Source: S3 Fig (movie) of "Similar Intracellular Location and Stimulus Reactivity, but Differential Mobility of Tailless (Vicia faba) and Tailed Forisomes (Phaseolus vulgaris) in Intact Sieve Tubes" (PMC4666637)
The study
Forisomes are spindle-shaped protein bodies inside the sieve elements (sugar-conducting phloem cells) of legumes. The authors compare tailless forisomes of broadbean (Vicia faba) with tailed forisomes of bushbean (Phaseolus vulgaris) in living, intact plants: where they lie, which membranes their tips contact, and how they respond to a remote stimulus.

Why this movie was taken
It shows phloem of Phaseolus vulgaris, seen through a window cut in the cortex under the main vein of a leaf still attached to the plant. The stimulus is a heat shock: the leaf tip, 3–4 cm away, is burnt with a lighter flame. The forisome of interest is in the middle of the screen. Single grey-scale panel with black side bars; confocal microscope in transmission mode, 40x water-dipping objective, no stain or fluorescent marker. Whether the leaf was gently rubbed beforehand ("priming"), the flow direction, frame interval, moment of burning and scale are not stated for this movie.

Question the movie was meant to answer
What happens, if anything, to the shape and position of a tailed forisome after a distant heat shock?

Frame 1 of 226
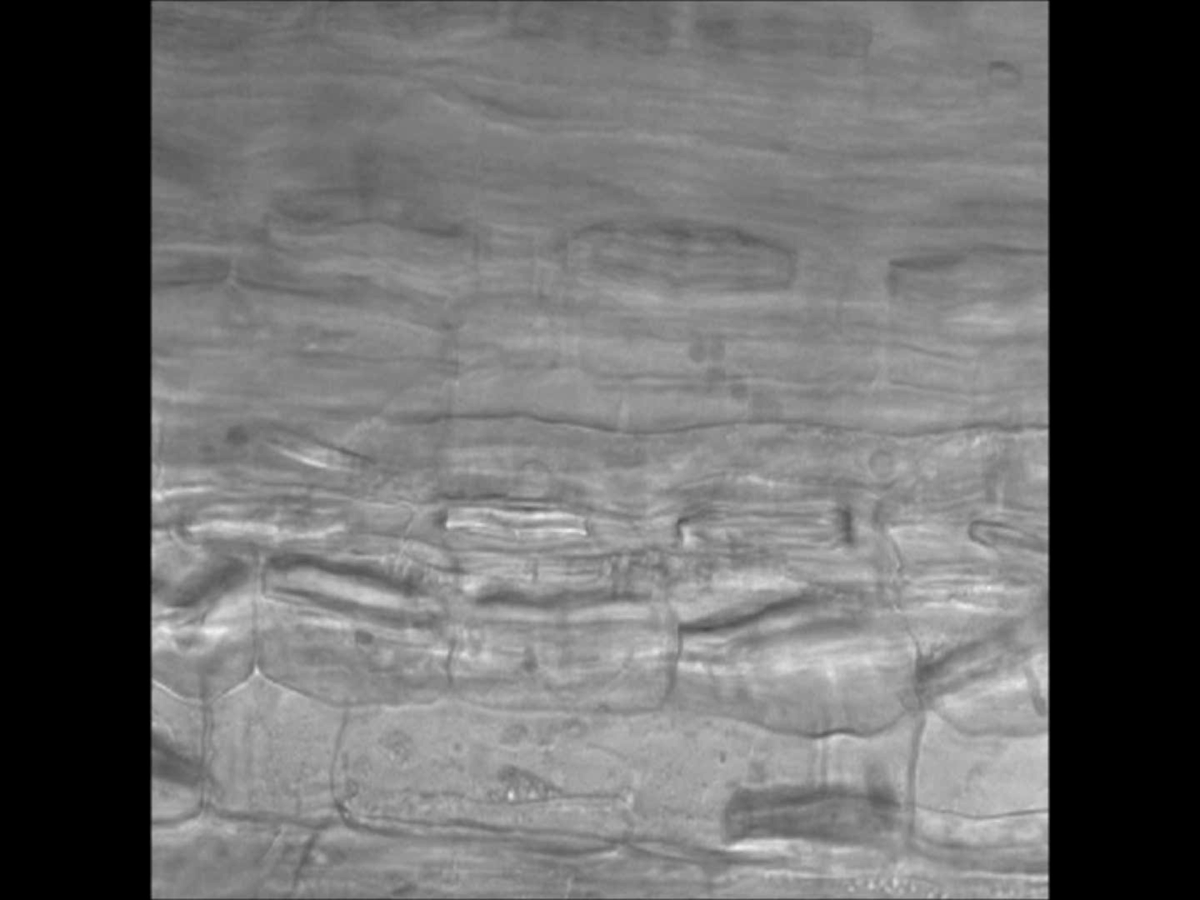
This is living bushbean phloem, still attached to the plant and exposed through a window in the cortex. Its sieve elements are long cells joined end to end through perforated sieve plates. Together they form tubes that carry sugar solution under pressure, supported metabolically by companion cells.

Legume sieve elements also contain a forisome, a bundle of SEO-family proteins. Other work shows that it shortens and swells when calcium rises, without ATP, and recondenses when calcium is removed; in *Phaseolus* it bears thin tails. The dispersed form is thought to plug the tube. Burning the distant leaf tip tests whether a signal travelling along the vein, probably electrical with calcium entry, can trigger that switch or displace the body.

At the start the tissue looks intact: narrow, elongated phloem cells with cross walls lie beside wider parenchyma cells with smooth walls and scattered cytoplasmic particles. Slender, sharply refracting bodies lie in the narrow central files, as a condensed forisome would, but I cannot identify the target or its tails with confidence. The blunter, angular bodies are probably calcium oxalate crystals. One still frame shows neither flow nor any response, so this is my reference state.

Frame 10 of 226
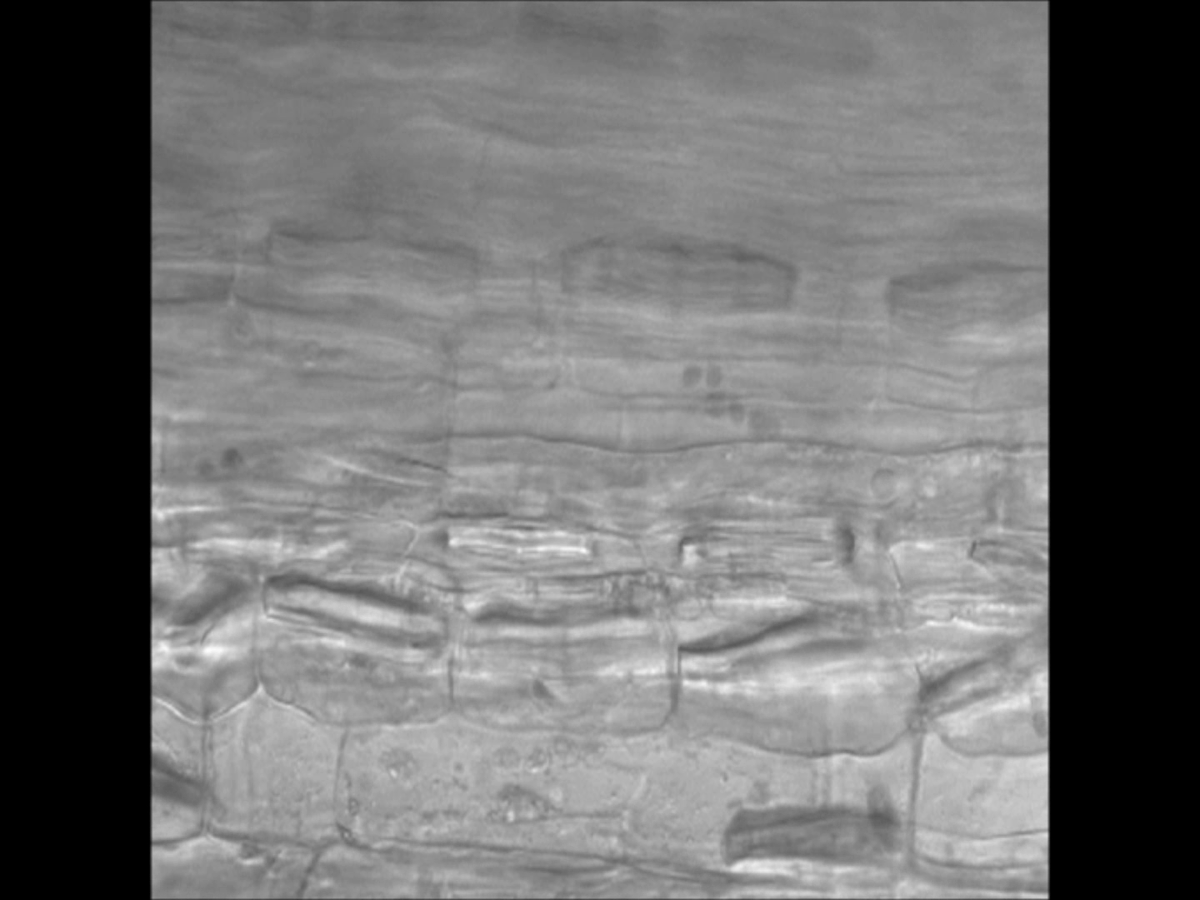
A condensed forisome is probably starting to move along its sieve tube. The best candidate is the slender, oblique, needle-like body in a narrow file above the blunt crystals. Relative to walls and crystals it lies about two-thirds of a body length further along the vein than at the start. The whole tissue shifts across the vein in the same step, but hardly along it, so leaf movement does not explain the advance. Drag by flowing sap, or by a pressure difference, would carry a condensed body this way.

The body stays long and narrow, about as thick as before. Its contrast is lower and its outline somewhat longer, which a new depth of focus or a tilted body would also produce. A forisome switched by calcium should shorten, thicken and lose its sharp contrast, so I see no clear switch here.

The straight, blunt-ended body in the central file keeps its length and its place between its neighbours, which fits a crystal. Handling or burning the leaf tip could have shifted the tissue, but the movie does not mark that moment. Organelles in the wide parenchyma change with focus, so I cannot read streaming from them.

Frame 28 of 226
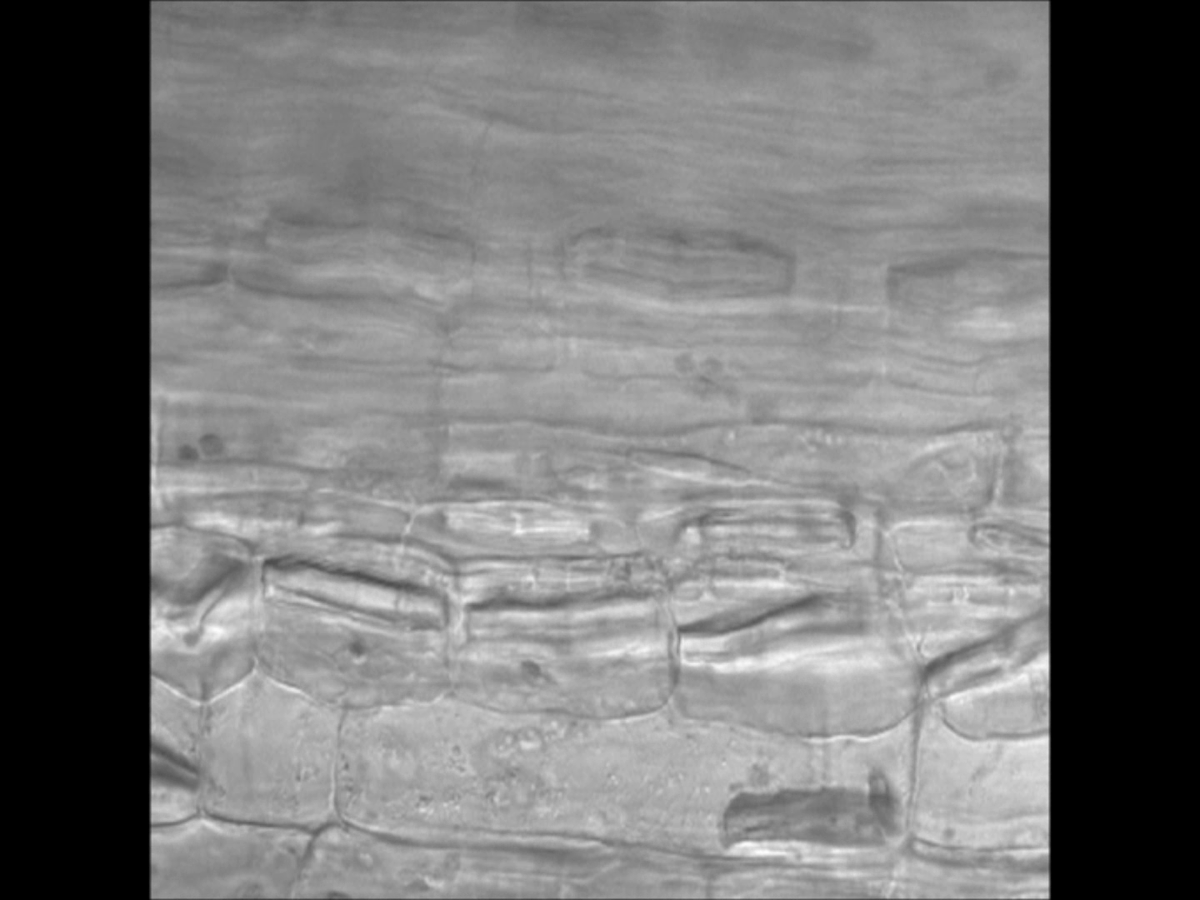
The forisome candidate is travelling fast along its sieve tube without dispersing. It advances in two steps, each about one and a half of its own body lengths and both in the same direction, while walls and crystals hardly move along the vein. It leaves no spindle behind and no second one appears ahead, so this is most simply one moving body. The second step comes with a sideways tissue shift and a new depth of focus, but that shift runs across the vein and cannot produce the advance.

The body stays slender, with the same length and thickness within error and a sharp outline, so I see no calcium-driven swelling. Sap flow or a pressure change most likely drags the condensed protein along. Each image is held for eight or nine frames, so the apparent halt between steps is a gap between images and does not show intermittent flow. Whether the burn caused the movement is unknown.

It also passes a transverse wall. An intact forisome should not fit through sieve pores, but this wall spans several narrow files and so probably belongs to a wider cell at another depth. The body has probably stayed within one long sieve element.

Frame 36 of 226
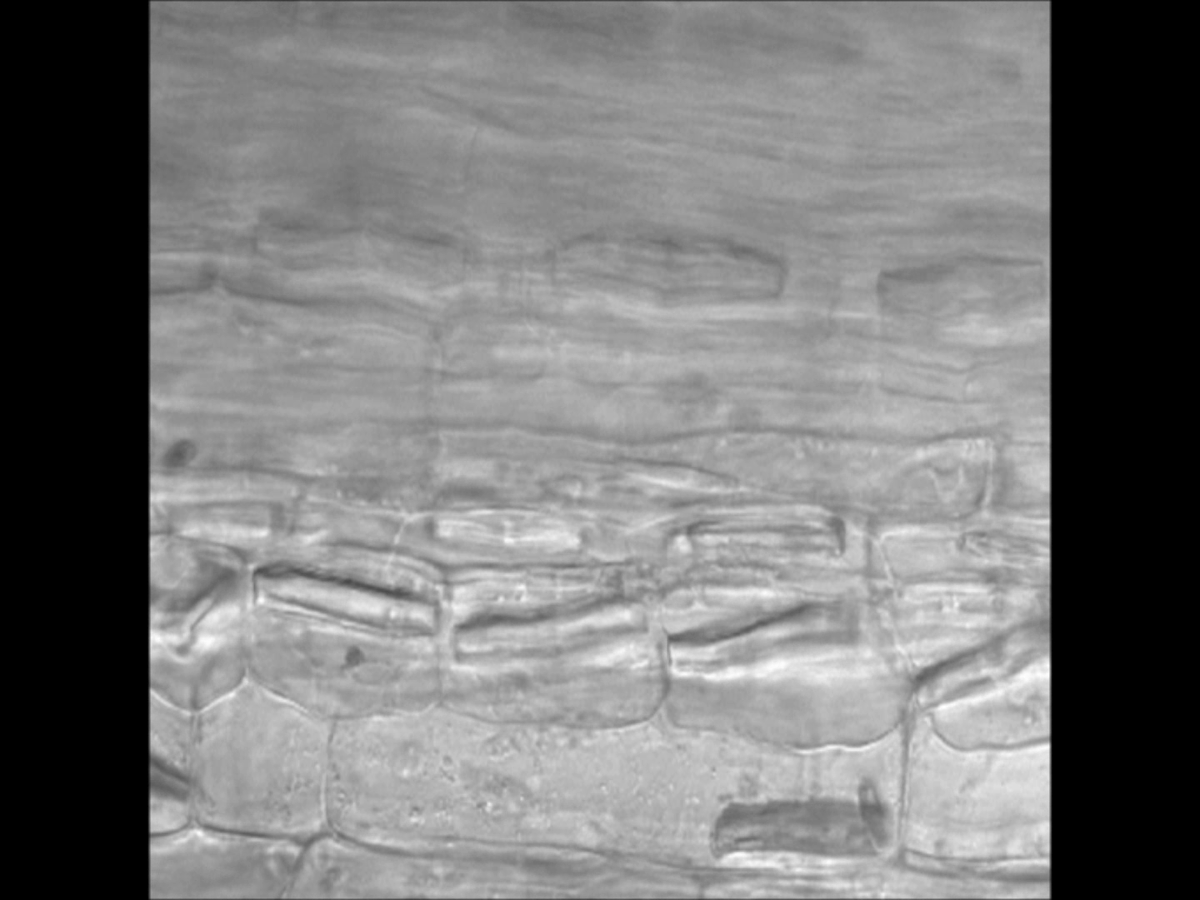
The forisome candidate stays condensed and has stopped travelling along its file. When the walls, cross walls and crystals move together, it moves with them by about the same amount, so its place in the cell is unchanged after its earlier rapid advance. Either sap is no longer dragging it, or it has come to rest against the membrane or some other contact. A tethering tail is possible, but I see none that I can tell from the sieve element's own edges.

The slender, tapered outline is still there at the same thickness, with no sign of the shortening and swelling that calcium causes. Its upper edge looks softer, but focus has changed across the tissue, so I do not read that as early dispersal.

The new depth shows a squared end on an inclusion in the larger cells below, supporting calcium oxalate: legume veins are often lined by such crystal cells. The parenchyma particles also look different, but refocusing hides any streaming.

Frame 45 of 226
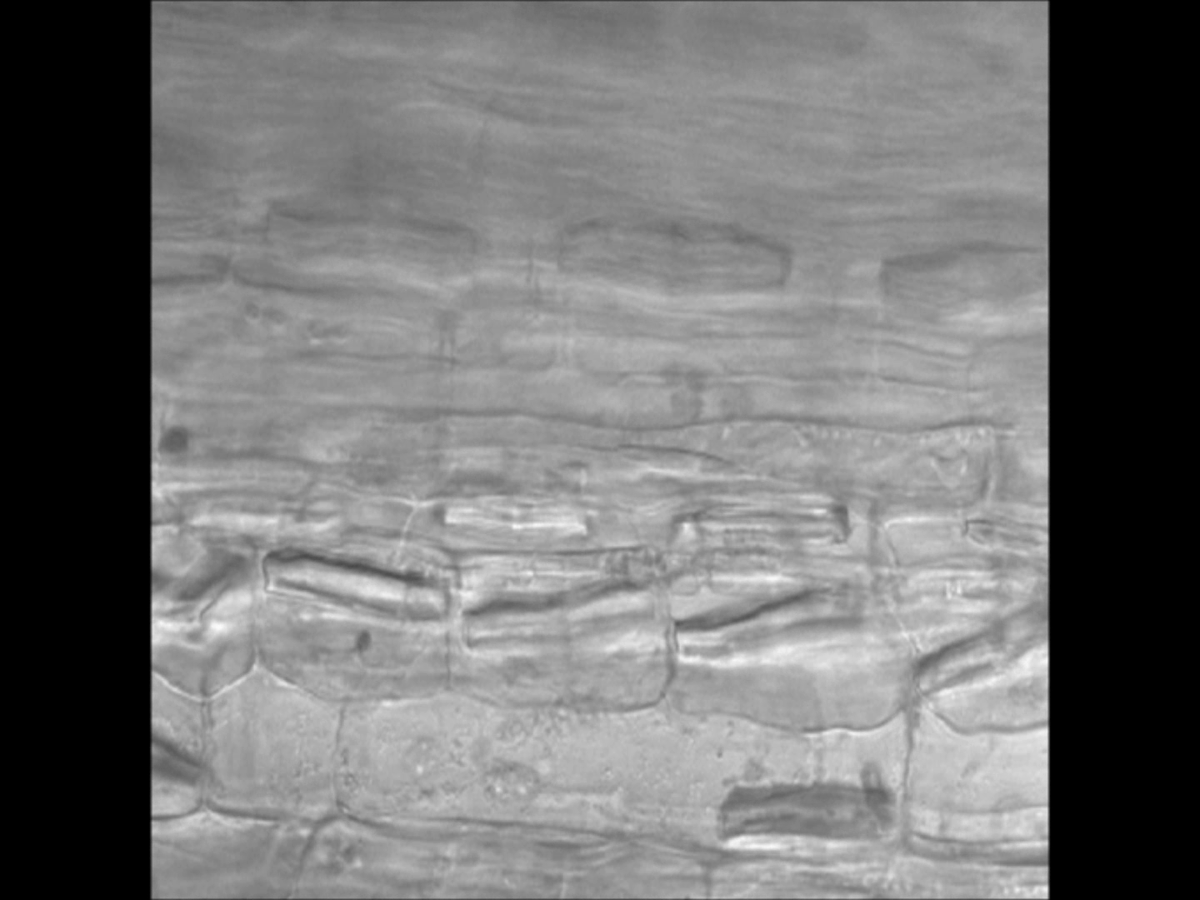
The forisome candidate stays condensed and keeps its place in its sieve tube. The surrounding walls and crystals are displaced, and the body goes with them to within a small fraction of its length. That second image at the same site makes a resting contact with the membrane, or slack local flow, more likely than a chance catch in mid-travel, though a tether remains a guess because I see no definite tail.

The body keeps its slender taper, its thickness and its contrast. Calcium should make it shorter and thicker and, because dispersed forisomes are nearly invisible in ordinary light microscopy (PMC7825422), fainter. I therefore see no sign that a calcium signal has switched it here, and cannot tell whether the leaf has been burnt yet.

The displacement is slightly uneven along the vein, so the leaf probably flexed or tilted. The new depth brings a rounded, granular body into view in the wide parenchyma cell, possibly a nucleus surrounded by plastids; its appearance is not evidence of streaming.

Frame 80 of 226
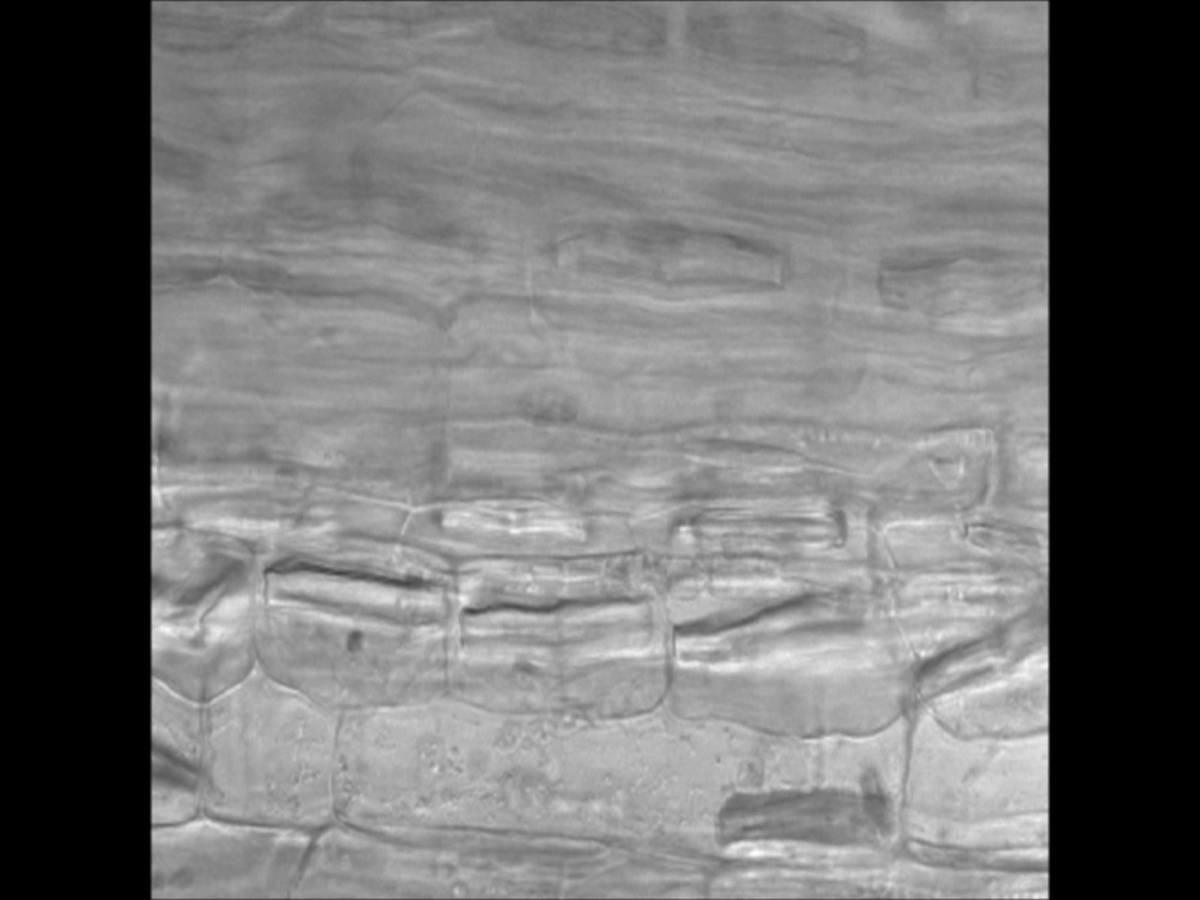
The forisome candidate first rests, fades a little, and then moves again. It stays at its resting site through three new images, although the tissue shifts and refocuses around it. In the last two of these its lower edge blurs and its contrast falls by roughly a quarter to a third. In the final step the whole spindle lies about half a body length further along its sieve tube. Both its ends have advanced, beyond the walls' small shared movement, so true displacement fits better than a tilted body cut at another level.

The fading matters because a forisome that disperses loses its refraction and can vanish in ordinary light microscopy (PMC7825422). The dark upper edge persists, however, and the body becomes no rounder or clearly thicker. Refocusing, a tilt of the body before it moves off, or a weak and partial calcium response could each explain it. Full dispersal is not seen.

After the move a fine line runs from the leading tip toward the next cross wall. It could be the tail expected of a *Phaseolus* forisome, but a membrane or wall edge would look the same. The particles in the parenchyma differ mainly because other layers of cytoplasm are in focus.

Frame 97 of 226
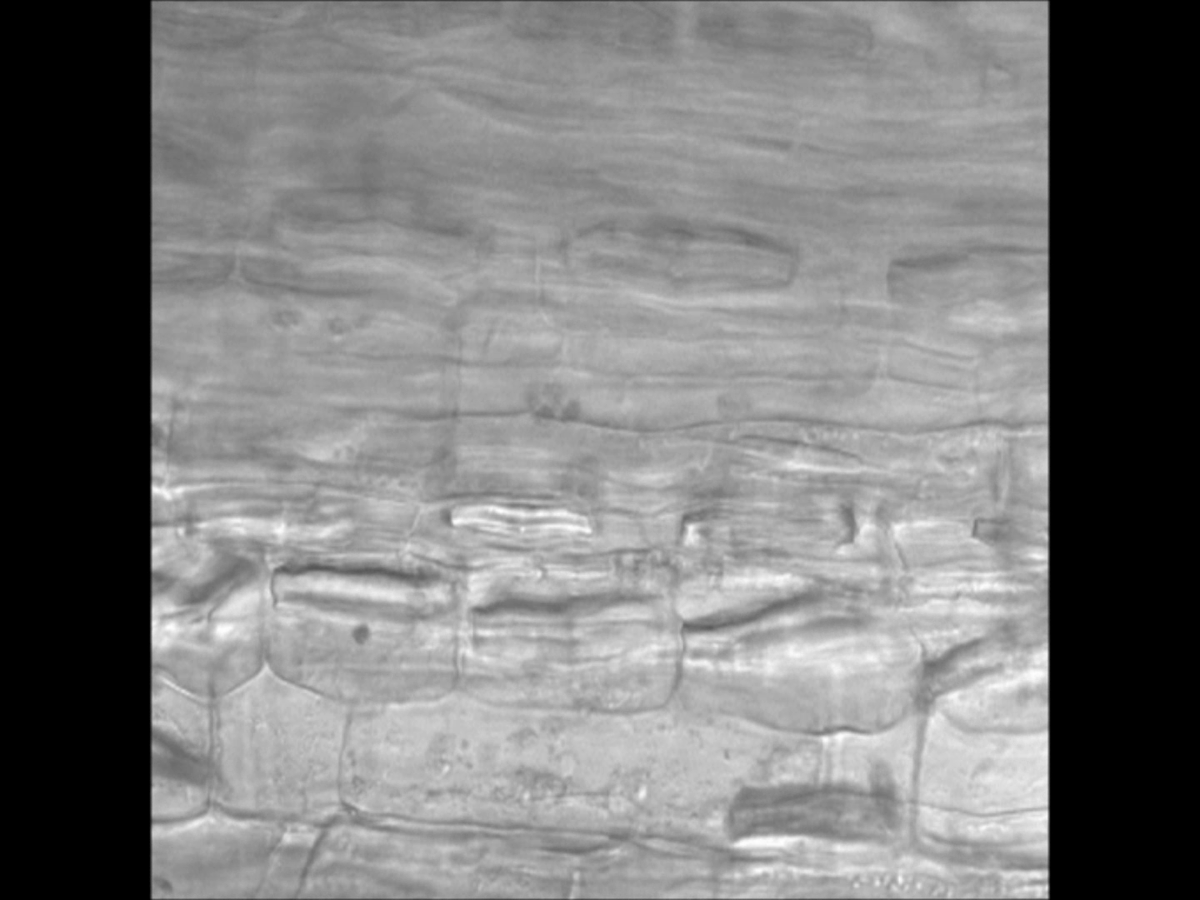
The forisome candidate advances again and looks fully condensed. In the first step of this interval the spindle moves by a bit under half its length toward the next cross wall, with both ends displaced. The walls' small shift along the vein is far too small to account for this, and in the next image the body holds its new place. It continues the direction of its earlier travel, so renewed drag by sap or a pressure difference is the likeliest cause.

The spindle keeps its length and thickness while its lower margin becomes strongly refracting and its contrast recovers. That argues against dispersal now. If the earlier fading was a partial calcium response it has reversed, but a better focus explains the gain as simply.

The body now occupies part of the path where I saw the fine line. A tail pointing ahead would have travelled with the tip, so the line may have been a membrane or wall edge, and I still cannot name a tail.

The cross wall ahead has lost its curved outline, and rounded granular bodies, possibly plastids or nuclei, appear in neighbouring files. These are newly focused layers, not a stimulus response.

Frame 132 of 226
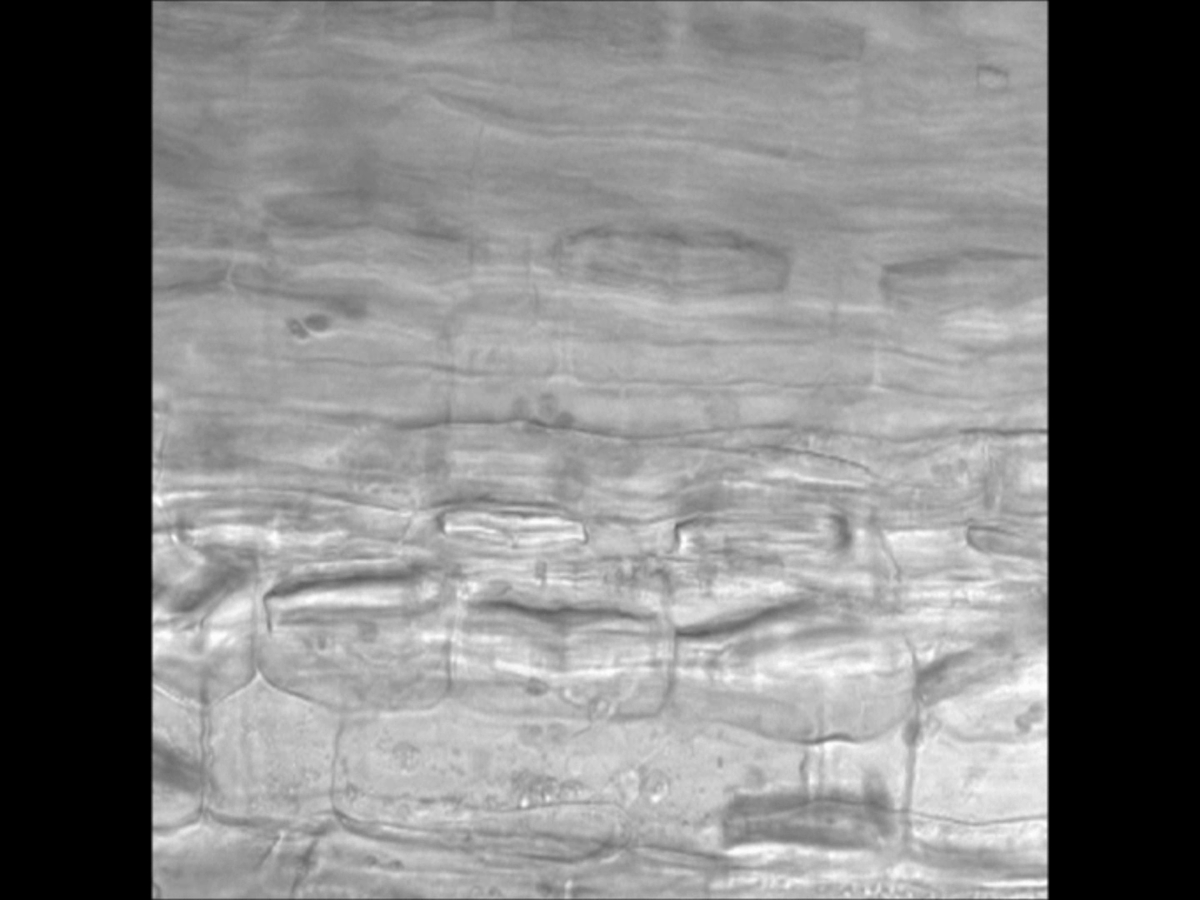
The forisome candidate still gives no clear calcium-type response, although its outline is now harder to follow. It stays a long, tapered spindle at first. Then the tissue jumps to a new depth, and the body's dark margin softens while a bright band remains along it. By the end, a thin, curved dark edge lies above that band, and its tip keeps nearly the same place relative to the crystals. Dispersal should give a shorter, thicker plug; this outline stays elongated, so a new optical section through a tilted body, or through the sieve-element wall beside it, is more likely. I cannot exclude a subtle change in the protein, and I see no definite tail or renewed transport.

The crystals, which cannot respond to calcium signalling as a forisome does, change their edges in the same step, which supports refocusing. Likewise, a dark granule fades in a crystal-containing cell while rounded bodies, possibly plastids, sharpen elsewhere. None of this shows that a heat signal has arrived.

